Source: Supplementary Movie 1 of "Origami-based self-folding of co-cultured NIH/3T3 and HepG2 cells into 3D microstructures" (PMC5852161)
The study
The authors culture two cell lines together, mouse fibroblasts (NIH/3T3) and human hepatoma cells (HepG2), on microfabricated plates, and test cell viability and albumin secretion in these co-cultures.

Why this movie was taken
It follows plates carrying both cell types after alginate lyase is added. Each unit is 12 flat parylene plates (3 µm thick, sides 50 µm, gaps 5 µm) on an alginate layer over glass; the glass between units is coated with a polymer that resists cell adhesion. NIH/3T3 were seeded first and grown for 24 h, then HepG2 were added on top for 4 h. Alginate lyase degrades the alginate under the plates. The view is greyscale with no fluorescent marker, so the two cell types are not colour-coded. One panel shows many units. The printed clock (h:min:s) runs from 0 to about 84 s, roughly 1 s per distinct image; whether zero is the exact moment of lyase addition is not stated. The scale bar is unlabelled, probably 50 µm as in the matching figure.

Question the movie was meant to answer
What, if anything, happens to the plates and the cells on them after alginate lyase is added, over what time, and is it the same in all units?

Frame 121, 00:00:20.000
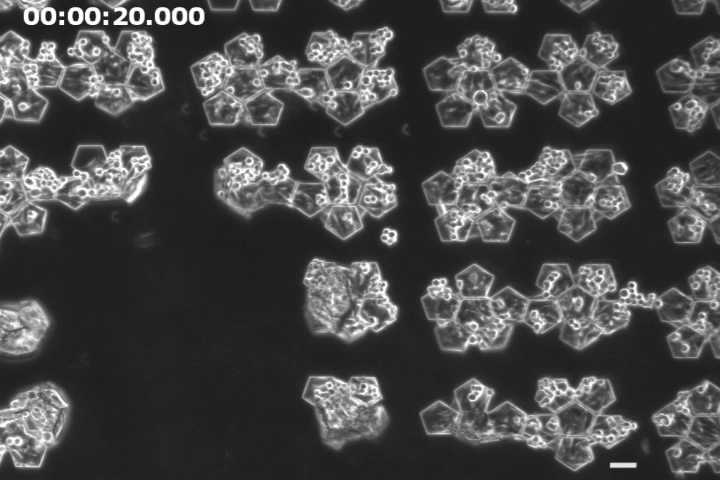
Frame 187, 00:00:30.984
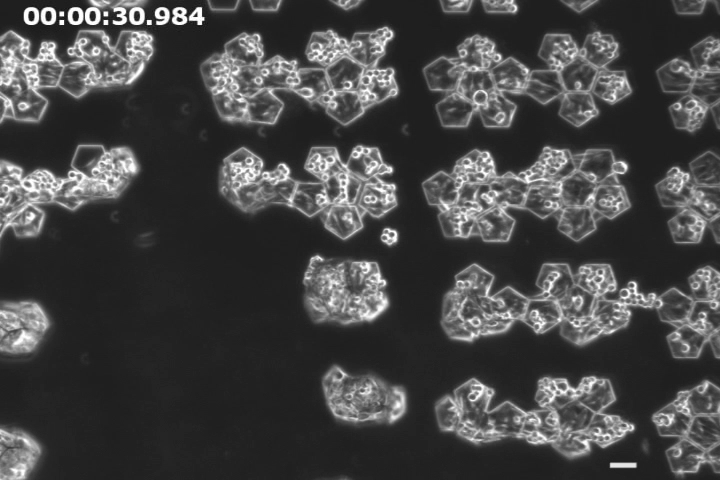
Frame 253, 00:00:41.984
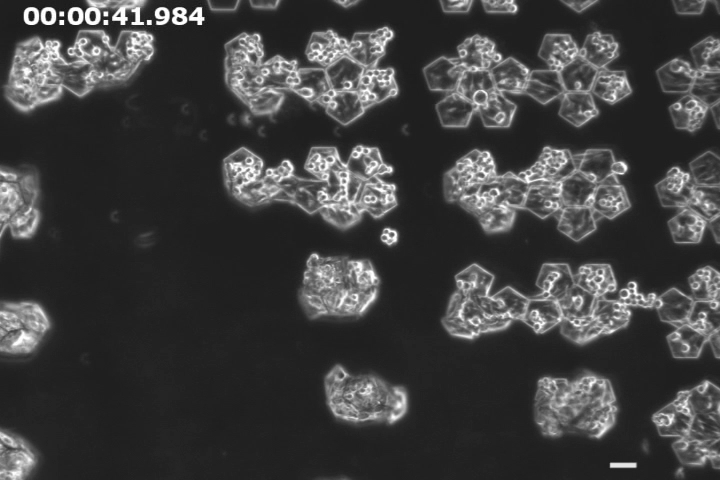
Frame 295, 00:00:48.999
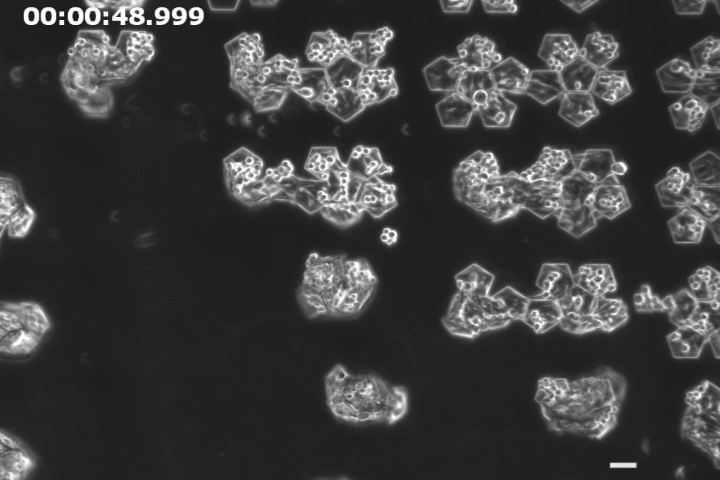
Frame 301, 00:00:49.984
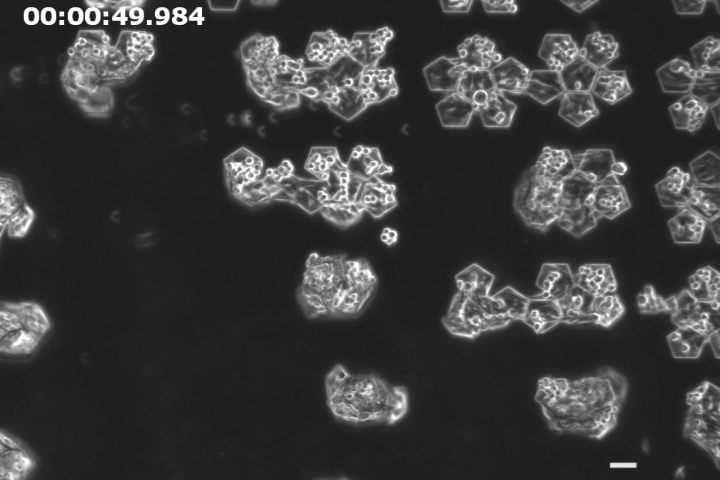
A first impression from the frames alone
One net curls early but swings out of order after about a minute. Frames: the left half curls at 10-11 s, among the earliest, yet swings only at 71-72 s, about 22 s after its third-column neighbour, which curled later. It is nearly motionless for about 20 s, then moves about 150 µm within one second. A front that simply spreads cannot explain this inversion. Inference: a residual anchor at the joint or inner plate outlasted the alginate elsewhere, possibly alginate or cells gripping the glass, while bridging cells kept elastic prestress. The absence of visible creep before the snap differs from the third-column second-row half, which crept about 15 µm first.

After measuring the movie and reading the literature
One late outer plate probably delayed one net
One folding cell-covered net waited about a minute while a single outer plate stayed in place, and flipped over within a second as that plate left; the same plate was clearly the last to leave in only four of the seven nets measured, so this is not a general rule.

What cannot be tested comes first: nothing in this unlabelled film shows attachment, alginate or force, and the other movie shows folded structures only. Everything about why a plate stayed is inference.

The net in column 2, row 2 does curl early and swing late. Its lower and left outer plates lift by 10 s, whereas its neighbour lifts the matching plates at 29-34 s; yet the neighbour swings at 50 s and this net at 72 s. Its left edge then moves about 150 µm between consecutive one-second images.

The first reader put the hold at the narrow joint. The joint shifts 6-8 µm by 38 s, 34 s before the swing. What stays is the upper outer plate, number 8 in Fig. 2a: its apex moves less than a micrometre for 71 s, no more than untouched plates, and is gone in the next image. It is the last of seven left-half landmarks at all four thresholds. The likely reading is a curled half slung between plate 8 and the still attached right half, flipping when plate 8 gave way.

This is not a rule for all nets. Of seven measurable, plate 8 is strictly last in four, ties with the joint tip in one, and is not last in two. In the neighbour it slid first and the joint tip left last; in column 2, row 3 it lifted at 4-5 s while lower plate 11 stayed flat until the swing. With a looser threshold it is strictly last in only two. Leaving is also partly the swing itself.

Release runs roughly from lower left to upper right, with wide scatter. Fitted without this net, its upper plates 8, 2 and 1 are 37-46 s late, the largest residuals, though another net has a plate 30 s late. Their shared upper edge mildly favours slow alginate loss or poor enzyme access. HepG2 load correlates weakly with lateness, but an equally loaded plate 8 next door was early.

A bump is unlikely: six static references move at most 0.06 pixel per step. Local flow is not excluded, because a partly visible net in column 4 moved at 70-72 s. A small movement precedes the snap by one image.

The paper reports only folding within 2 min. The 2012 cell origami paper already has loaded plates waiting for detachment. The inversion is real in one net; its likely explanation is ordinary.

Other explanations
1. Joint or inner plate as the anchor (first reader). Against, in c2r2: joint and inner plate shift or lift at 14-38 s. For: the joint stays in focus until the swing, so partial holding is possible; in c3r2 the joint tip left last, in c2r1 it tied. 0.12 for c2r2.

2. Cells or HepG2 clumps gripping the glass at plate 8 (a cause of the hold, not exclusive of plate 8). For: dense clump; brightness and lateness correlate weakly over 70 plates (Spearman 0.25, p=0.04, plates not independent). Against: equally loaded plate 8 of c3r2 (0.47 vs 0.44) is 6-9 s early; MPC resists adhesion. 0.25.

3. Bump or flow pulse at 71-72 s. Against: six static references move at most 0.06 px; six of eight other boxes at baseline. For: c4r2, partly out of view, changes strongly at 70-72 s (8.4, 4.9, 11.6) and c3r2 shows 2.8 at 71 s (median 1.8); several nets jump at 75 s, after the swing. A local flow is not excluded. 0.08.

4. New contraction just before the swing. For: 1 s precursor. Against: peeling gives the same. Not separable here. 0.15, not exclusive.

5. Drift or splice: references static, cadence regular. Below 0.01.

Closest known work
Nearest: PMC3521028 (opened at passages), Cell Origami 2012. Same: traction-loaded parylene plates stay until detached, then fold; adherence of the sacrificial layer is a critical condition; a glass-tip push triggers single plates. Differs: gelatin, and the passages read report no spontaneous late plate delaying a 12-plate net.

PMC5852161 (source, opened): same movie, no timing analysis.

PMC7174313 (passages): 3T3 sheet on a degradable gel peels and wraps HepG2 spheroids; continuous sheet, minutes, no plates.

PMC6414652 (passages): adhesion failure releases stored tension as sudden recoil; single cells in fibres.

PMC6710780: not opened, abstract opening only, tensegrity model of cell origami.

Left as new: a timed description of one late net with one outer plate still in place, and the per-plate scatter in one field.

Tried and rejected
My first claim, that plate 8's release marks the swing in all 6 nets, was too wide: a check already had the joint tip last in c3r2 and tied in c2r1, and omitted c2r3, which goes against it. The 'within 2 s' test is weak: plate 7 or the joint tip also leave within 2 s of the swing in 3 of those 6 nets each. Swing times in a check were entered by hand; measured ones are 51 s (c2r1) and 55 s (c3r3), others unchanged. Strict-last counts depend on threshold (4 or 2 of 7). c2r4 was already deformed at the first frame and not counted. Joint anchor: disfavoured in c2r2. Bump: no global shift, local flow not excluded. HepG2 load: weak, with a counterexample. A misplaced tracking box in a check was redone in a check. Clean front: only approximate (R2 0.68, robust scatter 10 s).

